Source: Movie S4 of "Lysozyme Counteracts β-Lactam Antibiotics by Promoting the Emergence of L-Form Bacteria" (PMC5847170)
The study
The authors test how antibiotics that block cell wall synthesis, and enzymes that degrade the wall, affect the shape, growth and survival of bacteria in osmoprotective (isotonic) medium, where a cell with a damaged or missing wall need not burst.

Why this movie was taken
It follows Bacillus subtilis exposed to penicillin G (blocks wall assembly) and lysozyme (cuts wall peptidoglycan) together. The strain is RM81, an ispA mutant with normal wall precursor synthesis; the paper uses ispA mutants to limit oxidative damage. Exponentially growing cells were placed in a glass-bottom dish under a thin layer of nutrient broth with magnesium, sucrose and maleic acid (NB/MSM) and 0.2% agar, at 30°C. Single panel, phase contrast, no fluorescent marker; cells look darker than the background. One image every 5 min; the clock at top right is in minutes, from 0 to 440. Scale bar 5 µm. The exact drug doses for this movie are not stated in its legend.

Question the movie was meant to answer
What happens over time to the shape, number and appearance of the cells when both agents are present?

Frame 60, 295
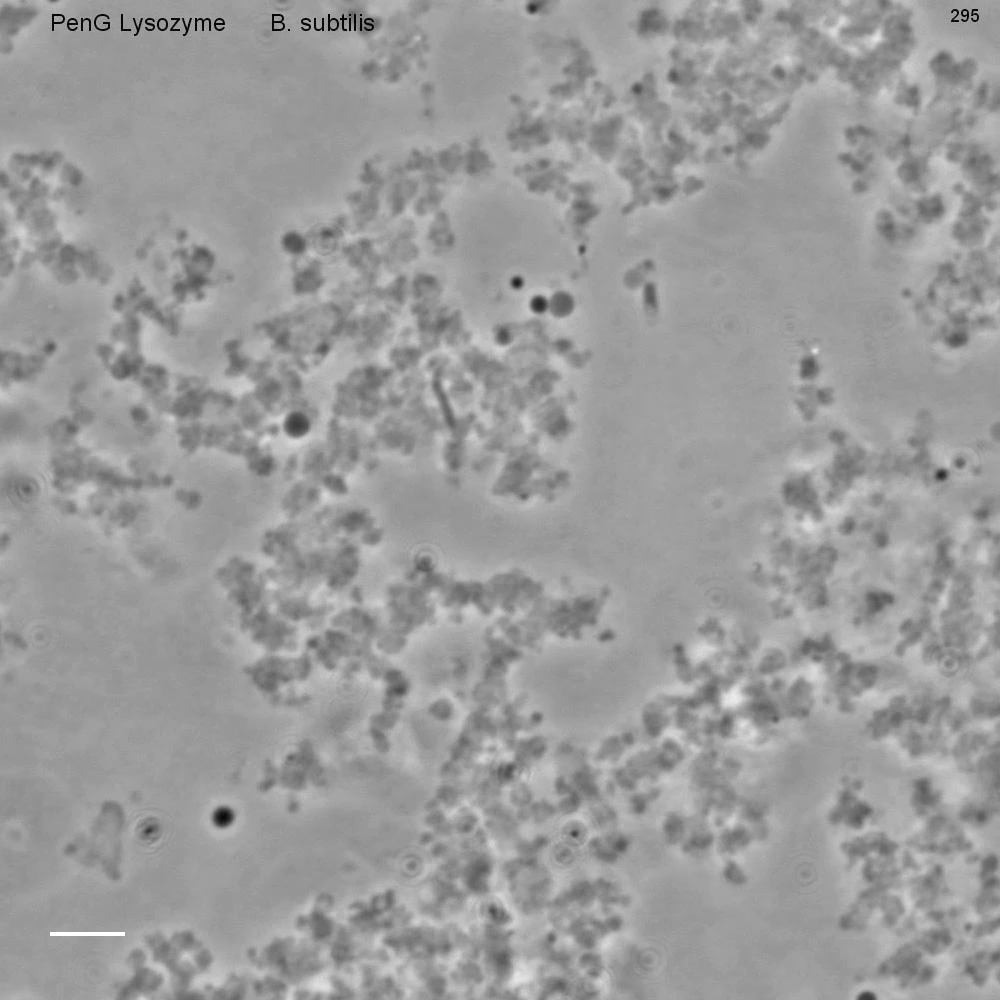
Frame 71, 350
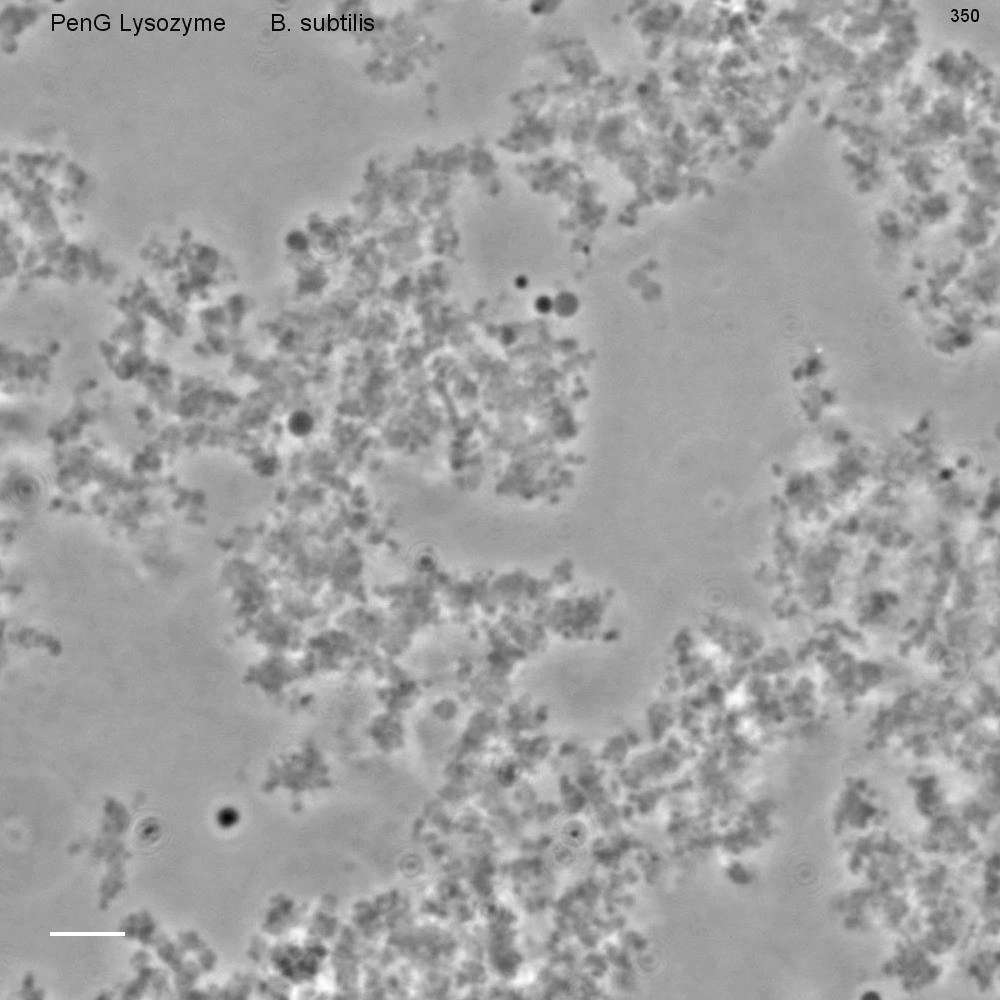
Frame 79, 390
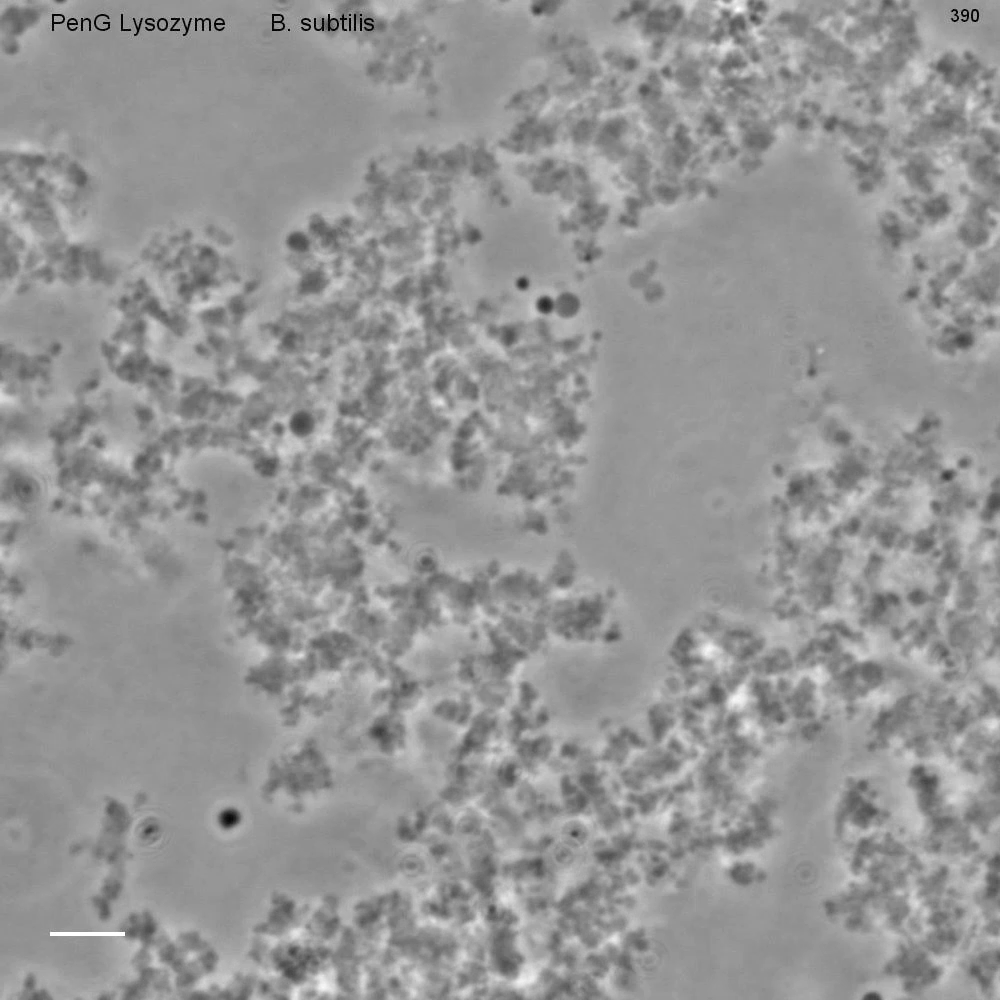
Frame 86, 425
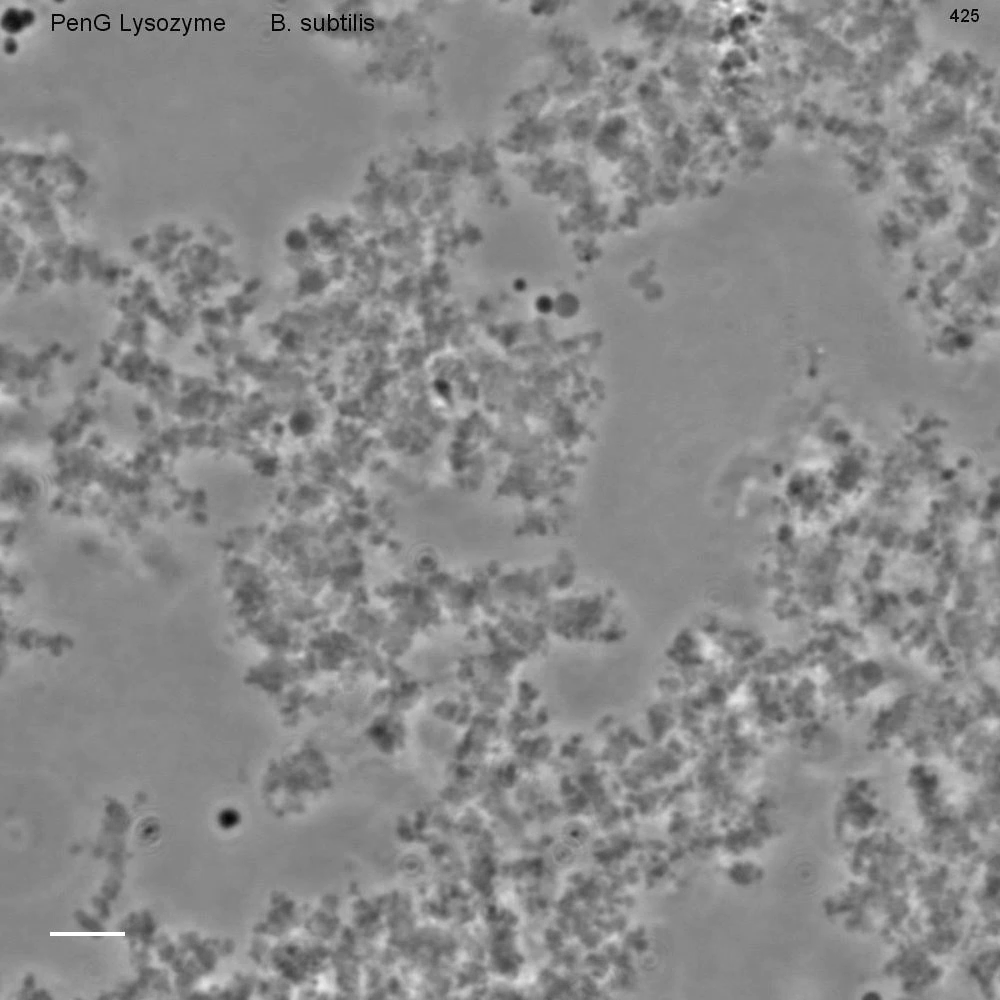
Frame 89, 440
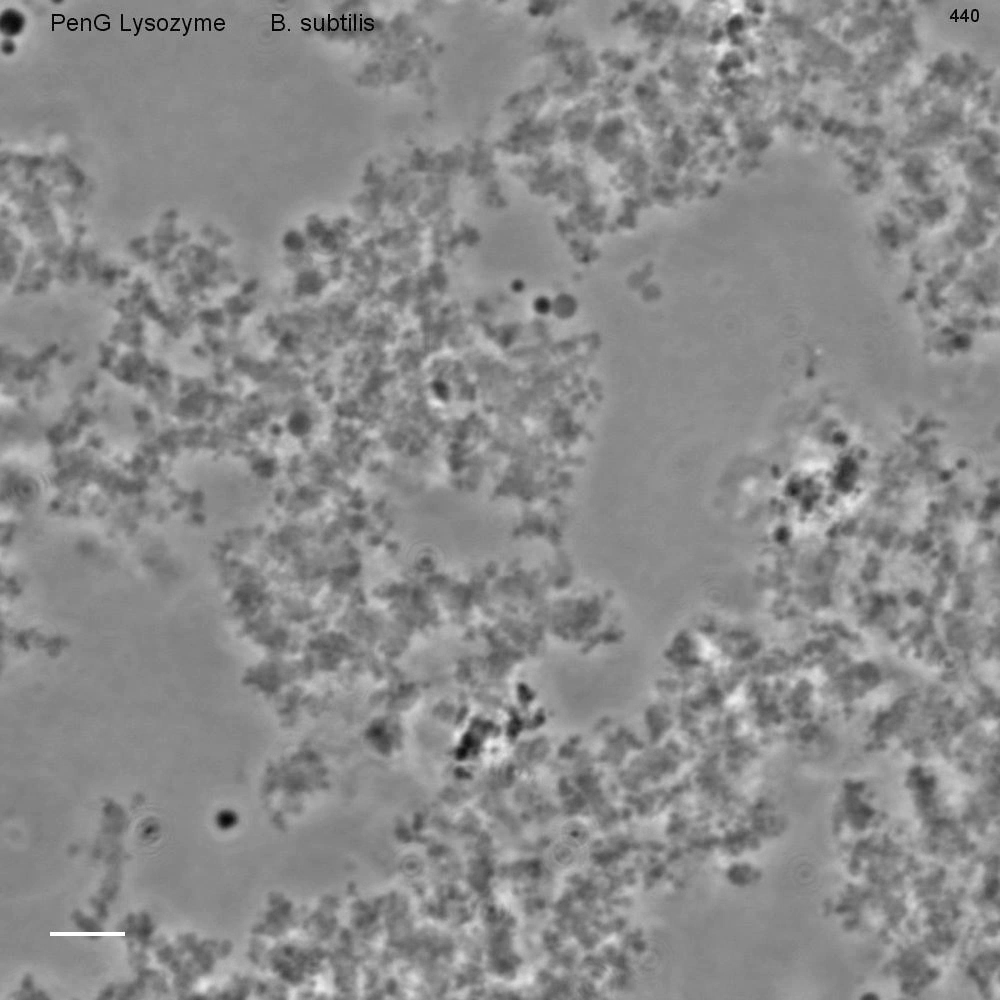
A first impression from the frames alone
Patches of neighbouring L-forms condense together, and one patch recovers. Groups of grey lobes turn very dark, several of them within one 5-min step (295-300, 395-400, 425-430). The boundaries are local and untouched lobes lie close by. The upper-right patch is grey again by about 325, while others stay dark. Shared cytoplasm through unresolved tethers, a damage signal passing between contacting cells, local energy collapse, or local drying or lifting of the agar would each make neighbours change as a unit. Reversal in one patch argues against simple death there.

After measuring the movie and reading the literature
Clusters of wall-less bacteria suddenly darken together
In one movie of wall-less Bacillus, five small groups of neighbouring lobes turned dark late on, four of them within five to ten minutes, without a field-wide focus change; one group later turned grey again, and the cause is untested.

First, what cannot be tested here: thickness, water content, membrane potential, continuity between lobes and viability. The movie is one phase-contrast plane every 5 min, so the cause stays open.

What is seen: Bacillus cells without a wall spread as grey lobed colonies under soft agar. Late in the movie five small groups of lobes turn dark while lobes nearby do not. Four of the five do so in one or two steps: upper right and lower left at 295-300 min, upper left at 390-400, lower centre at 425-430. The right-hand group takes about 25 min. During the 295-300 step the rest of the field was quieter than before, sharpness was stable and the stage hardly moved, so field-wide focus, gain or drift is not the cause. Some blobs in the upper right were already changing one step earlier.

One of five groups, the upper right, returns to baseline by 330 min; the lower left fades partly; three are seen too briefly. 'Recovery' is unproven, since the grey lobes come back with altered outlines.

Darkening may mean denser or thicker. In the one small isolated lobe I could measure, area stayed the same and summed contrast doubled, which rounding at constant volume would not give in an idealised simulation. That favours denser cytoplasm, perhaps by water loss. But several measurements do not fit neatly: thresholded area rose in two other patches and in one S. aureus cell, and an isolated walled rod that narrowed and darkened in one step lost summed contrast. Inflow or a rise in height under lifting agar remains nearly as likely.

Single cells darken abruptly as well: that rod, and two cells in the S. aureus movie, one of which turned pale in one step 50 min later. The grouped event was not seen in three other L-form movies, two of them small crops; Movie S1 shows only a gradual clump. What needs explaining is the grouping. A lobed L-form that is still one cell would do, but no tether is resolved. Two groups about 76 um apart starting in the same step hint at an outside trigger; chance could also give that.

The parts of the paper I read, Fig 2 and Fig S3 do not mention it. The nearest paper I opened notes that surface tethering flattens and lyses L-forms; condensation after membrane damage is known from an abstract. I call this a real, modest observation of a known kind. Fast z-stacks with cytoplasmic GFP bleaching would decide.

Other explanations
A. Thickness or confinement: flat lobes rise or round up as soft agar lifts or splits, then flatten again. About 35%. For: lobes and pale rings rearrange at onset, area falls in the upper-left pair, stronger halos, thin 0.2% agar layer and L-forms growing inside agar (source), surface tethering flattens L-forms, reversal follows naturally. Against: doubled summed contrast at constant area in the one small lobe, which upward inflow could still give; the walled rod darkens too. B. Still-connected L-form explains the grouping: about 35%; compatible with water loss or A; no tether resolved, not tested. C. Damage signal by contact: about 5%; spared neighbours, no wave seen, but 5-min sampling could miss one. D. Local drying or fluid pocket: about 15%; 2 of 5 patches, about 76 um apart, began in the same step, which hints at an outside trigger; coincidence of any two among five in about 30 steps is roughly 30% likely. E. Field-wide focus, gain or drift: <5%; local focus change is not excluded and belongs with A. F. 'Recovery' is lysis or content loss: about 35% for the single fully reversing patch; outlines came back altered.

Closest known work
Nearest opened: PMC7434903 (passages), B. subtilis L-forms by the same laboratory's methods: tethering to surfaces can cause flattening and lysis; phase-dark objects without DNA are mentioned. Same: flattening changes L-forms under the microscope. Left as new: several lobes darkening together in minutes, and 1 of 5 groups reversing. PMC4510147 (passages): 94% of ispA+ and 35% of ispA- protoplasts lysed in similar experiments; lysis, not darkening. PMC8055701 (abstract only, not opened): cytoplasmic condensation from membrane damage and leakage under aminoglycosides and fluoroquinolones; nearest for the water-loss or damage reading, different drugs, groups not mentioned in the abstract. PMC4244569 and PMC5052740: search listing only.

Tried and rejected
Frame-difference and 40-px block detectors: swamped by motion and edge shift, so no event rate. Window-mean contrast: halo cancels darkness. Field-wide focus, gain and drift: rejected. Constant-volume rounding as the only cause: does not fit the one small upper-left lobe in an idealised, isolated-lobe simulation with assumed optics; not rejected for other lobes. The walled rod as proof of water loss: withdrawn, because its summed contrast fell. A check returned nothing and was rerun as checks. Stage jitter of about 7 px clips the upper-left patch at the frame edge.

